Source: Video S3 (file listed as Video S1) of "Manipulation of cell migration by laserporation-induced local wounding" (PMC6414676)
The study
The authors use a brief focused laser pulse to open a small pore in the membrane of single Dictyostelium discoideum cells (laserporation) and film how the cells behave afterwards. Cells sit on a carbon-coated coverslip, which absorbs the laser energy, and are slightly compressed under agarose.

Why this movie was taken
If it is Video S3, the cell is a PI3K-null mutant, wounded once to test whether PI3K signalling matters for the response to a wound. If it is Video S1, the cell is wounded five times to test the effect of repeated wounds. A single panel shows transmitted light in grey, with no fluorescent marker. The supplement says a white dot marks the wound position. The clock runs from 0 to 80 s over 41 frames, so about 2 s apart (Video S1 is described as 10 s apart). No scale bar is visible in the frames supplied.

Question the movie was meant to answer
Does a local membrane wound change the cell's shape or movement, and if so, how and when?

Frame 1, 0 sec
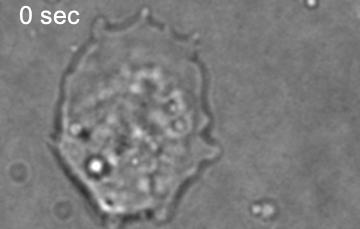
This is a single Dictyostelium amoeba, flattened between agarose and a carbon-coated coverslip, and it crawls by remodelling its cortex. Arp2/3-driven actin assembly pushes the membrane out at the front, while myosin II contracts the sides and rear. In other work, PI3K makes PIP3 at the leading membrane and promotes protrusion, although cells lacking PI3K still move. A laser pore lets calcium in, which recruits annexin and calmodulin and triggers actin assembly, and small pores seal within 2–4 s (PMC5964096, PMC7226253). The experiment asks whether such a local injury also redirects the whole cell's motility. This is most likely the PI3K-null cell, because the paper's other two films show a cell wounded five times and a wound in an aggregation stream.

At time zero the cell is intact and spread, and probably polarised. A broad, organelle-free band of cortical cytoplasm lies behind the scalloped margin, which carries several short pointed projections, as expected of an actin-rich front. The opposite end tapers between smooth, straight flanks, suggesting a contractile rear, but one frame cannot prove direction of travel. Granules and round vesicles, probably endosomes and perhaps contractile vacuole bladders, pack the cell body, and a small pointed protrusion juts from one flank. I see no leakage, blebbing, collapse or wound marker, so this serves as the baseline.

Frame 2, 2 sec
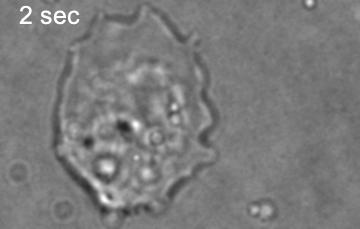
The cell is still crawling, and this interval supports the earlier guess about its polarity. The margin over the organelle-free cytoplasm moves outward: the scallop beside the leading point fills into a nearly straight edge, and the adjacent shoulder swells to a new corner. At the opposite end, a small spike on the flank is drawn in and part of the rear edge shifts slightly forward. Actin assembly is probably pushing the front while myosin II contraction pulls in the rear. The other flank bulges slightly above its pointed protrusion, deepening the notch between them.

Inside, vesicles and granules shift and change contrast within 2 s, probably through cytoplasmic flow, motor transport and movement in depth. A strong dark-and-bright pair now stands out mid-body, but a granule or vesicle coming into focus could explain it, so I would not call it the wound. I see no local blebbing, leakage or retreat, so no wound response is evident yet.

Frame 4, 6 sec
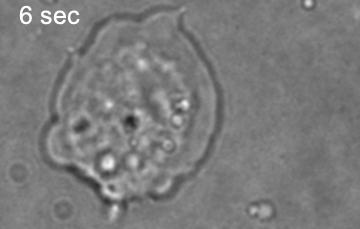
Between 4 and 6 s the cell abruptly changes how it protrudes, from a scalloped, pointed edge to smooth, rounded expansions, and its body stops advancing. On the left flank, straight until 4 s, a clear, organelle-free lobe with a sharp neck swells out within 2 s, and a smaller rounded lobe appears beside the rear. These look like blebs: myosin II probably raises internal pressure, membrane lifts off the cortex at weak points, and cytosol fills the gap before actin rebuilds underneath. Fast actin-driven protrusion could look similar without an actin label. On the opposite flank the notch fills and its pointed protrusion is absorbed into one convex, organelle-poor margin. The front notch, deeper at 4 s, also fills while the leading tip shifts sideways.

The rear edge draws forward, leaving a thin, bright stalk, probably a retraction fibre. The front is therefore losing its lead while the flanks take up the expansion.

No wound has been marked yet. In other work, light pressure under agarose alone switches Dictyostelium from pseudopods to blebs within seconds (PMC7007555), so these lobes are best read as spontaneous or caused by compression.

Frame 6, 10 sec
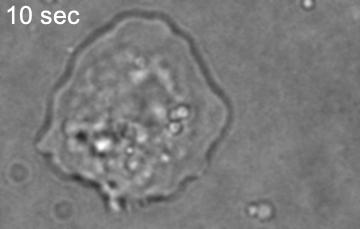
The cell keeps remodelling its cortex while its forward travel stalls, and the bleb-like bulges of the previous interval do not persist. By 8 s the left lobe has lost its neck as the flank above moves outward, leaving a tapered corner that is still pointed at 10 s. Actin and myosin have probably rebuilt under the lifted membrane, although an actin-driven lobe could reshape the same way. The pointed leading tip falls back and is absorbed by 8 s into a broad, rounded front, and the cell body shifts slightly rearward. That front then narrows on one side while the right flank pushes out to a blunt corner and the edge behind it stays indented, so protrusion is shifting sites.

Granules draw back from the front, widening its clear zone, and two flank vesicles move rearward, mostly by 8 s. A large bright vesicle meanwhile travels forward, so this is not simple whole-cell drift; internal flow and motor transport may both contribute. The rear stalk shortens, consistent with a retracting fibre.

The dark mid-body spot fades, probably a vesicle leaving focus. The cell has no marked wound and no leakage, so this loss of forward drive appears spontaneous.

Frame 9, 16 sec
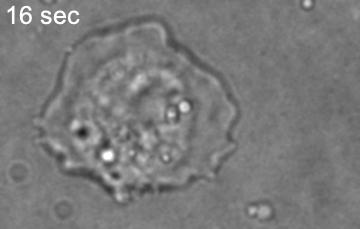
The cell is wounded at 12 s, when the marker appears just inside the left flank, and for the next 4 s it stays intact and keeps changing shape almost in place. Its forward advance had already stalled before the wound, so that stall cannot be a response to it.

By 16 s the organelle-free rim is wider, most clearly on the right flank, as granules gather closer to the centre. Actin network growing along the edge could exclude them, and contraction could draw them inward. The right flank, away from the wound, bulges and then sprouts angular points, but it was already protruding at 10 s, so this is not yet redirection. The front narrows to a blunt corner. Nearest the wound, the left corner splits into short points without collapsing.

I see no leakage or bleb at the wound site. In other wounded Dictyostelium the pore closes within 2–3 s and actin at the wound peaks near 6 s, almost normally even in PI3K-null cells (PMC9564287). This pore has therefore probably sealed by 16 s, though nothing here reports it. The dark spot beside the marker was there before, so it is not the pore.

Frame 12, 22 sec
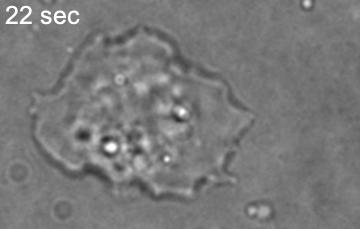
The cell is now giving up its old front and pushing out at both flanks, the first sustained retreat since the wound 10 s earlier. From 18 s the front's left shoulder draws inward, pulling away from a speck fixed on the substrate, and the front edge falls back at every step and becomes notched. This suggests that actin assembly has weakened there while cortical contraction pulls the edge in. The front had stopped advancing before the wound, so injury may have tipped a stalled front into retreat rather than halted an active one.

On the wounded flank, the corner first broadens, then the edge below it swells into a smooth, clear lobe between 20 and 22 s. Membrane near the wound can therefore still protrude. The speed and shape suggest a bleb, but a similar lobe formed before wounding. The opposite flank extends a pointed, organelle-free sheet, while the rear leaves thin retraction fibres and bulges beside them.

The timing fits a wound-induced loss of polarity, and in other work cells wounded at the front retract it (PMC9895069), but this mark lies on a flank and spontaneous reorientation fits too. Protrusion on both sides shows no clear escape direction yet.

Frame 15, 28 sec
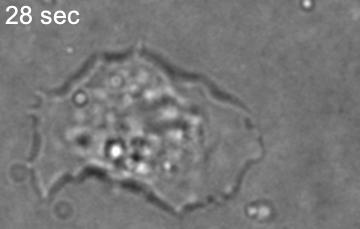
The cell is dismantling its former front and reversing along its old axis, with new protrusion largest on the flank opposite the wound. The old front falls back in every frame, with its tip left as a short, thin spike, probably a retraction fibre. Granules now come almost to this edge, so the clear cytoplasm that marked it as the front has largely gone, suggesting that actin assembly has declined there while myosin II-driven contraction probably pulls it in.

On the unwounded flank, the edge between the spikes fills by 24 s, then becomes a broad convex lobe by 26–28 s. Its granule boundary is sharp, as expected if a dense actin network excludes organelles.

The wounded flank has not withdrawn: its rounded lobe squares off by 26 s, then extends a pointed corner rearward by 28 s while the edge beside it turns concave. The cell body meanwhile shifts toward its former rear, nearly as fast as it moved forward at the start, and hardly at all away from the wounded flank. Polarity is therefore reversing, but it is not yet directed away from the wound, and spontaneous turning could still explain it.

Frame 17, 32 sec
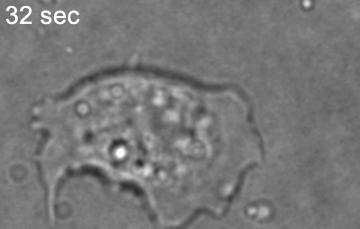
The cell now shows the layout of a reversed amoeba: its old front behaves like a rear, while its former rear protrudes. The old front falls back over both intervals and smooths from a scalloped edge into one taut arc, trailing a thin fibre, as expected if actin assembly has stopped there and myosin II tension dominates. Nearby vesicles shift inward with it, probably carried by the contracting cortex or by cytosol flowing toward the new protrusions.

At the former rear, a pointed corner becomes a rounded, organelle-poor lobe by 30 s and reaches the image edge by 32 s. The unwounded flank adds a new shoulder, but the edge below its tip becomes indented, so protrusion there is no longer uniform.

The wounded flank draws in slightly and leaves small knobs, yet its corner lengthens into a thin spike whose tip advances, so it is not simply a retraction fibre. Protrusion is therefore not confined to the flank opposite the wound, and spontaneous turning remains possible.

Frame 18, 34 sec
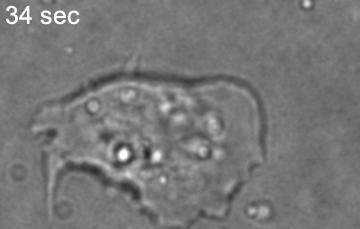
The cell now commits more clearly to the unwounded flank, and its contents stream that way. The upper part of that flank, concave at 32 s, swells within 2 s into a smooth, organelle-free lobe, while the tip below it stays put. The speed and roundness suggest a pressure-driven bleb, though fast actin assembly could look similar.

Vesicles across the cell body shift toward this flank, including those far from the lobe. Cytosol is therefore probably being driven by contraction elsewhere: the old front falls back further, lengthening its retraction fibres, and the wounded flank draws inward, its knobs collapsing into a pinched, folded edge. The spike there thins at its base and its tip no longer advances, so it now behaves more like a retraction fibre.

The protrusion at the former rear barely changes. This strengthens the case for turning away from the wound, but the 22 s lag leaves spontaneous reorientation possible.

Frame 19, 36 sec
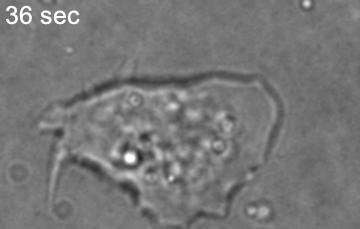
The cell keeps moving away from the wounded flank, and its contents now travel with the new front. The lobe that swelled out by 34 s advances again, and its rounded edge becomes flatter and more angular. A bleb usually expands once and stops, so actin assembly is probably now carrying this front forward, though a second pressure-driven expansion is possible.

Vesicles throughout the body shift the same way, and those behind the new front move about twice as far as those near the wounded flank. They nearly keep pace with the edge, yet the clear zone stays wide, consistent with contraction behind driving cytosol forward while cortical actin excludes organelles. Some bright granules dim, probably leaving focus.

The wounded flank narrows and draws in, and its spike shortens, supporting a retraction fibre. The old front falls back and flattens further. The former-rear lobe hardly moves, so one protrusion now dominates. Spontaneous turning is still not excluded.

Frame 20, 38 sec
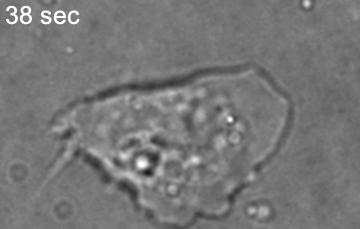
The cell crawls on away from the wounded flank, now with one front and one narrow rear. The new front advances again and its upper corner pushes outward, carrying the adjoining part of the old front with it, so the old front no longer retreats along its whole length. Its other half, near the wounded flank, still draws in. Steady advance over successive frames favours continuing actin assembly over a single bleb, probably with myosin II pulling in the rear.

The narrow tail on the wounded flank moves forward about as far as the front, so this is translocation rather than stretching. Vesicles move forward too, and the clear zone stays wide.

The long spike swings as its base is drawn in, and its visible tip shifts backward. It is therefore not a fibre simply anchored at that tip; it may be held partway along or be partly free. The former-rear lobe barely changes. Movement away from the wound now persists, but one cell cannot exclude spontaneous turning.

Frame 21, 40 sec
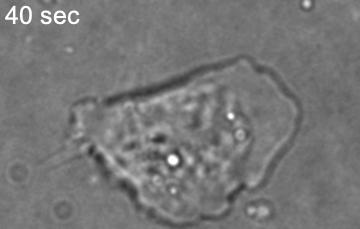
The cell releases its tail: the rear on the wounded flank retracts more than the new front advances, so the body shortens. The narrow, folded tail becomes a blunt, mostly clear knob, suggesting that adhesions let go while myosin II tension pulled the rear in, although a small rear bleb could contribute to its shape. The trailing spike swings again and now appears as two faint strands, as expected of retraction fibres that are partly free.

The front still advances and spreads toward the former-rear lobe. Nearby vesicles lag behind its edge, so the clear zone widens, consistent with cortical actin growth excluding organelles. The former-rear lobe only smooths its scallops.

A bright mid-body spot jumps forward while its neighbours hardly move. It could be a vesicle on fast motor transport or another coming into focus; it has only a third of the wound marker's width, so it is not a second wound. Movement away from the wounded flank persists.

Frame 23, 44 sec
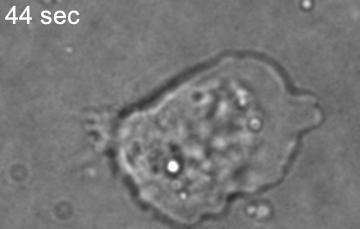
The cell completes its tail release and narrows its leading activity to one pseudopod pointing away from the wounded side. The broad front first draws out to a blunt corner, then to a square-tipped, organelle-free finger by 44 s, while the edge beside it advances only a little. Steady growth over two intervals favours local actin assembly, though pressure could help.

The rear gives way in steps. The tail knob shrinks slightly by 42 s, then the cell body pulls free by 44 s, leaving a rounded rear trailing a tuft of short fibres. Adhesions probably failed under myosin II tension, with thin membrane tethers left behind. The older strands fade, and the notch beside the former-rear lobe opens as the front's lower edge fills out.

A ringed vesicle behind the front moves forward. The bright mid-body spot moves sideways rather than forward, so organelle transport is not uniform. The cell remains intact and motile.

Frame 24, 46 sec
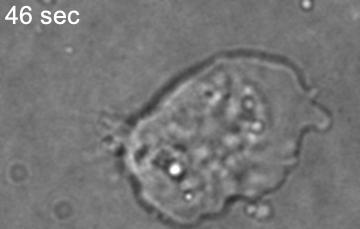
The cell keeps translocating away from the wounded side, but its front changes how it advances: the sheet beside the finger catches up instead of the finger simply lengthening. The shoulder nearest the old front spreads outward and absorbs much of the finger's base, leaving a tiny spike near the finger's former corner. The tip still advances, but narrows and bends toward the former-rear side. Actin assembly has probably broadened along this shoulder, while the opposite shoulder barely moves.

The rear advances at least as far as the tip, so traction and contraction keep pace with protrusion. Its tuft of fibres comes forward with it, suggesting that many of these tethers have lost their hold on the substrate. Vesicles advance unevenly: a dark-and-bright pair near the old front moves about as far as the rear, whereas the bright mid-body spot and dark vesicles near the tail lag, so the rear edge closes in on them. The former-rear lobe stays almost still, and I see no leakage or collapse.

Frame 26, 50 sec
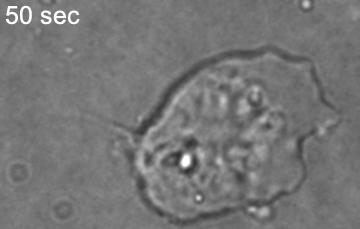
The cell broadens its leading edge as the old finger-shaped pseudopod loses its lead. The shoulder beside the former front advances much farther than the finger tip and becomes an angular corner by 50 s. The finger shortens relative to the body, ending in a thin point with small beads along one side, probably a collapsing tip or retraction fibres. Actin assembly has probably shifted to the wider edge. Granules lag behind the shoulder, so its clear zone widens.

The notch beside the former-rear lobe fills by 48 s, merging that lobe with the body outline. Between 48 and 50 s the previously slow opposite shoulder swells into a smooth, rounded bulge; a bleb or actin-driven growth could produce this.

The rear keeps advancing and its fibre tuft thins to a few strands, as expected when tethers detach. The bright mid-body spot now moves forward nearly as far as the rear, which further supports a vesicle or granule carried by the cell. Movement away from the wounded side continues, without visible leakage.

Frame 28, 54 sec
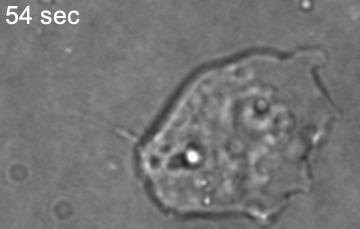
The cell slows and splits its leading edge into separate small protrusions while its rear keeps coming forward. The corner nearest the former front sharpens by 52 s, then puts out a rounded, granule-free lobe by 54 s, which could be a small bleb or a local burst of actin assembly. Between it and the old finger tip the edge barely moves and straightens, as if under tension. The finger tip itself stays put, so its lead has ended. Below it, the rounded bulge becomes an angular corner by 52 s instead of continuing to swell, suggesting that cortical actin now shapes it. On the former-rear side the membrane spreads over or around a pair of particles lying on the substrate, outlining them by 52 s and blurring them by 54 s; overriding and engulfment cannot be told apart here.

The tail advances about as far as the vesicles, so the cell contents close up on the stalled finger and the clear zone behind it narrows. The old-front flank flattens inward, so contraction there and at the rear may be driving this internal flow. The fibre tuft reduces to one main strand. The bright mid-body spot travels with its neighbours, again fitting a carried organelle. The cell stays intact and polarised away from the wounded side.

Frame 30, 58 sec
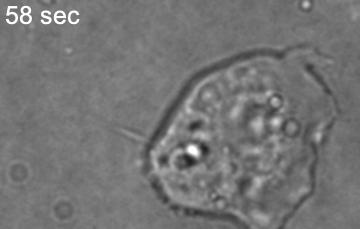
The cell keeps moving at a steady pace at its rear and shifts protrusion toward the former-rear side of its front. The lobe there, now lying over the pair of substrate particles, swells by 56 s into a smooth, rounded bulge. It then extends past the image edge by 58 s, while the notch beside it fills into a straight margin. Pressure-driven blebbing or actin assembly could drive this, and contact with the particles might promote it, but none of these is resolved. A blurred bright patch stays at the particles' position as the cell moves on, so they probably remain on the substrate beneath it, or are held in place inside it.

The small lobe nearest the old front does not persist: it breaks into thin points, and the edge beside it draws in slightly. The stalled finger tip rounds into the margin without a clear advance.

The tail moves forward by similar steps in each interval, while the remaining fibre stays nearly in place and more of its length near the cell is exposed, supporting an anchored tether. Short beads along the rear margin may be further remnants. The bright spot lags as the rear closes in, whereas a ringed vesicle moves frontward, showing uneven internal transport. Movement away from the wounded side continues.

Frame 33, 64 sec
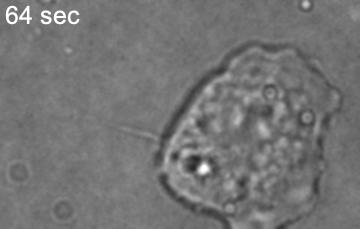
The cell continues away from the wounded side at a modest pace, with its rear advancing more than most of its front. The tail edge moves forward steadily while the single fibre keeps its outer end in place and more of it is exposed, as expected of a tether still anchored to the substrate.

At the front, the site beside the former front recovers: by 62–64 s its thin points merge into a rounded lobe, while the old-front flank behind draws in and leaves a concave shoulder. Contraction there may be pushing cytosol forward, since granules enter the lobe and a ringed vesicle approaches the leading margin, narrowing the clear zone. The finger remnant rounds into a small knob by 64 s, perhaps a minor bleb. The notch below straightens, and the former-rear lobe broadens at its base.

The bright spot dims at 60 s, then reappears and swings around its dark partner. It therefore behaves like a tumbling or refocusing organelle.

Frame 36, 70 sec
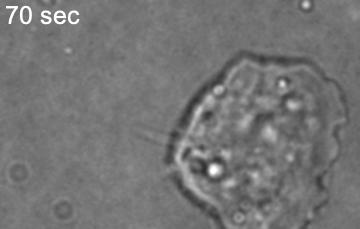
The cell shifts its protrusion away from the former front and rebuilds a broad leading sheet facing away from the wounded side. The margin below the finger remnant moves out mostly by 66 s, and the knob then merges into a wider lobe by 70 s. Granules do not follow, so an organelle-free band reopens, as expected if a dense actin network is growing there. Lower down, the edge fills toward the former-rear lobe and becomes scalloped by 70 s, suggesting uneven actin assembly or local adhesion rather than one smooth bleb.

The lobe beside the former front, which had recovered by 64 s, does not last: its margin draws in and straightens, probably under cortical tension. The rear keeps pace and the bright spot travels with it, again as a carried organelle. The anchored fibre fades, and by 70 s its visible end has shifted forward, so it may be detaching, though weak contrast could hide its tip. Directed movement away from the wounded side persists nearly 60 s after wounding.

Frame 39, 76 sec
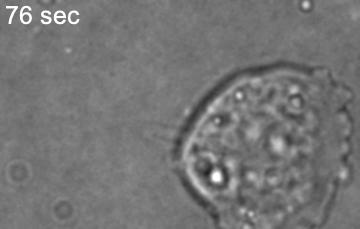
The cell consolidates into a fan shape, with one broad, toothed front facing away from the wounded side and a smooth, taut rear. The old-front corner is drawn in step by step, and by 76 s most of that flank joins the rear as a continuous arc, as expected of myosin II tension along a contracting cortex, although a small tooth still marks its leading end. A small bead left outside this edge is probably a retraction remnant.

The lower front advances more than the upper front, filling the indentation toward the former-rear lobe; a small notch deepens there at 74 s and is closed by 76 s. The margin becomes finely scalloped while its organelle-free band stays wide, which favours many local bursts of actin assembly, with adhesions perhaps holding the edge between them, over one large bleb.

The rear follows more slowly, and vesicles shift away from the old-front flank, consistent with contraction there. Faint fibres persist behind the tail, so their detachment is still unclear. The cell remains intact, and its polarity away from the wound is still holding, although a single cell cannot prove the wound caused it.

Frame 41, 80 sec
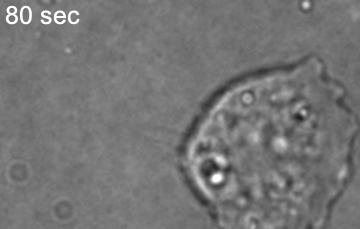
The cell keeps its polarity away from the wounded side to the end of the movie, but reshapes its front. The teeth merge by 80 s into a smoother, angular margin with one blunt corner, and the lower indentation fills, suggesting that scattered actin bursts have joined into a broader sheet. The small tooth beside the former front grows at each step into a pointed, granule-free projection while the flank behind it draws in.

The rear advances only slightly toward the nearly stationary bright spot, and its fibres fade almost from view; the cell now moves several times more slowly than at its fastest, near 38 s. A granule by the old-front flank becomes a ringed vesicle, probably by a change in focus.

The old front stalled before the wound and was in clear retreat from 6 s after it. The body first moved back toward its former rear, and it travelled away from the wounded flank only from about 20 s after the wound, continuing to the end without visible leakage. This is most likely the PI3K-null mutant, so PI3K does not appear essential for such reorientation, but one cell cannot prove the wound caused it.

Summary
A Dictyostelium amoeba crawls by coupling protrusion to contraction. Known work assigns front extension to actin assembly and rear retraction to myosin II; neither is labelled here. From 0 to 4 s the cell advanced behind a scalloped front, then swelled out lobes on its flanks (4–10 s) and its advance stalled. The wound marker appeared just inside one flank at 12 s. The cell stayed intact, and from 18 s its old front clearly retreated, losing its organelle-free zone by 28 s. Both flanks protruded at 20–22 s. From 22 to 30 s the body moved back toward its former rear, not yet away from the wound. The unwounded flank then became dominant, with a rapid swelling at 34 s and fastest travel near 38 s, while the wounded flank narrowed into a tail. That tail pulled free at 40–44 s, leaving fibres. The front then alternated between a finger (44 s), a broad sheet (50 s), separate small protrusions (54 s) and a toothed fan (76 s), and the cell slowed severalfold. At 52–56 s its former-rear edge spread over or around a particle pair on the substrate. At 80 s the cell still faced away from the wounded side.

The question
The movie answers this partly. After the wound, the cell changed shape and direction in two steps: the old front retreated from 18 s (6 s after the wound) as the body reversed, then from about 32 s (20 s after) the cell travelled away from the wounded flank until 80 s. This is consistent with loss of old-front protrusion, contraction of the wounded flank and a new front opposite it. Cause is not established here, because the forward stall and lobes came before the wound, the later front's flank was already bulging at 10 s, and there is no unwounded control. The paper's multiple-wound film supports a causal link: that cell moved away from all five marked wounds, and had been moving toward four of them just before. By elimination from the paper's other films, this is most likely the PI3K-null cell; the 2 s spacing alone does not show it, because all three films share it. If so, PI3K is not essential for such turning. Other work agrees that actin gathers almost normally at wounds without PI3K (PMC9564287). It also reports that myosin II-null cells escape wounds (PMC9895069), so myosin II contraction may help here but need not be the signal.

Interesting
1. The wounded flank protruded before it retracted: a lobe swelled at 20–22 s and its corner lengthened until 32 s. In other wounded Dictyostelium, actin briefly gathers and myosin II briefly leaves the wound site (PMC8156316), which could locally favour protrusion before contraction. The sequence is clear; its link to the wound is uncertain. Imaging calcium, actin and myosin II together, with sham laser pulses, would test it.

2. The new front kept changing form while its direction persisted (44–80 s), and the corner beside the old front repeatedly grew and collapsed. Polarity may therefore be more stable than any one protrusion. One proposal is that a wound lowers membrane tension locally and actin assembles farthest from it (PMC9895069). I am fairly confident of the pattern, less of its meaning. Actin, Ras-activity and tension reporters could separate blebs from actin-driven protrusions and follow the underlying polarity.

3. Vesicles shifted cell-wide toward the new front at 34–36 s, and at 50–54 s the tail and vesicles moved forward while the finger tip stalled. Rear contraction may drive cytosol forward, helping new protrusions. Confidence is moderate, since focus changes confuse tracking. Particle tracking in three dimensions, with myosin II inhibited or absent, would test it.

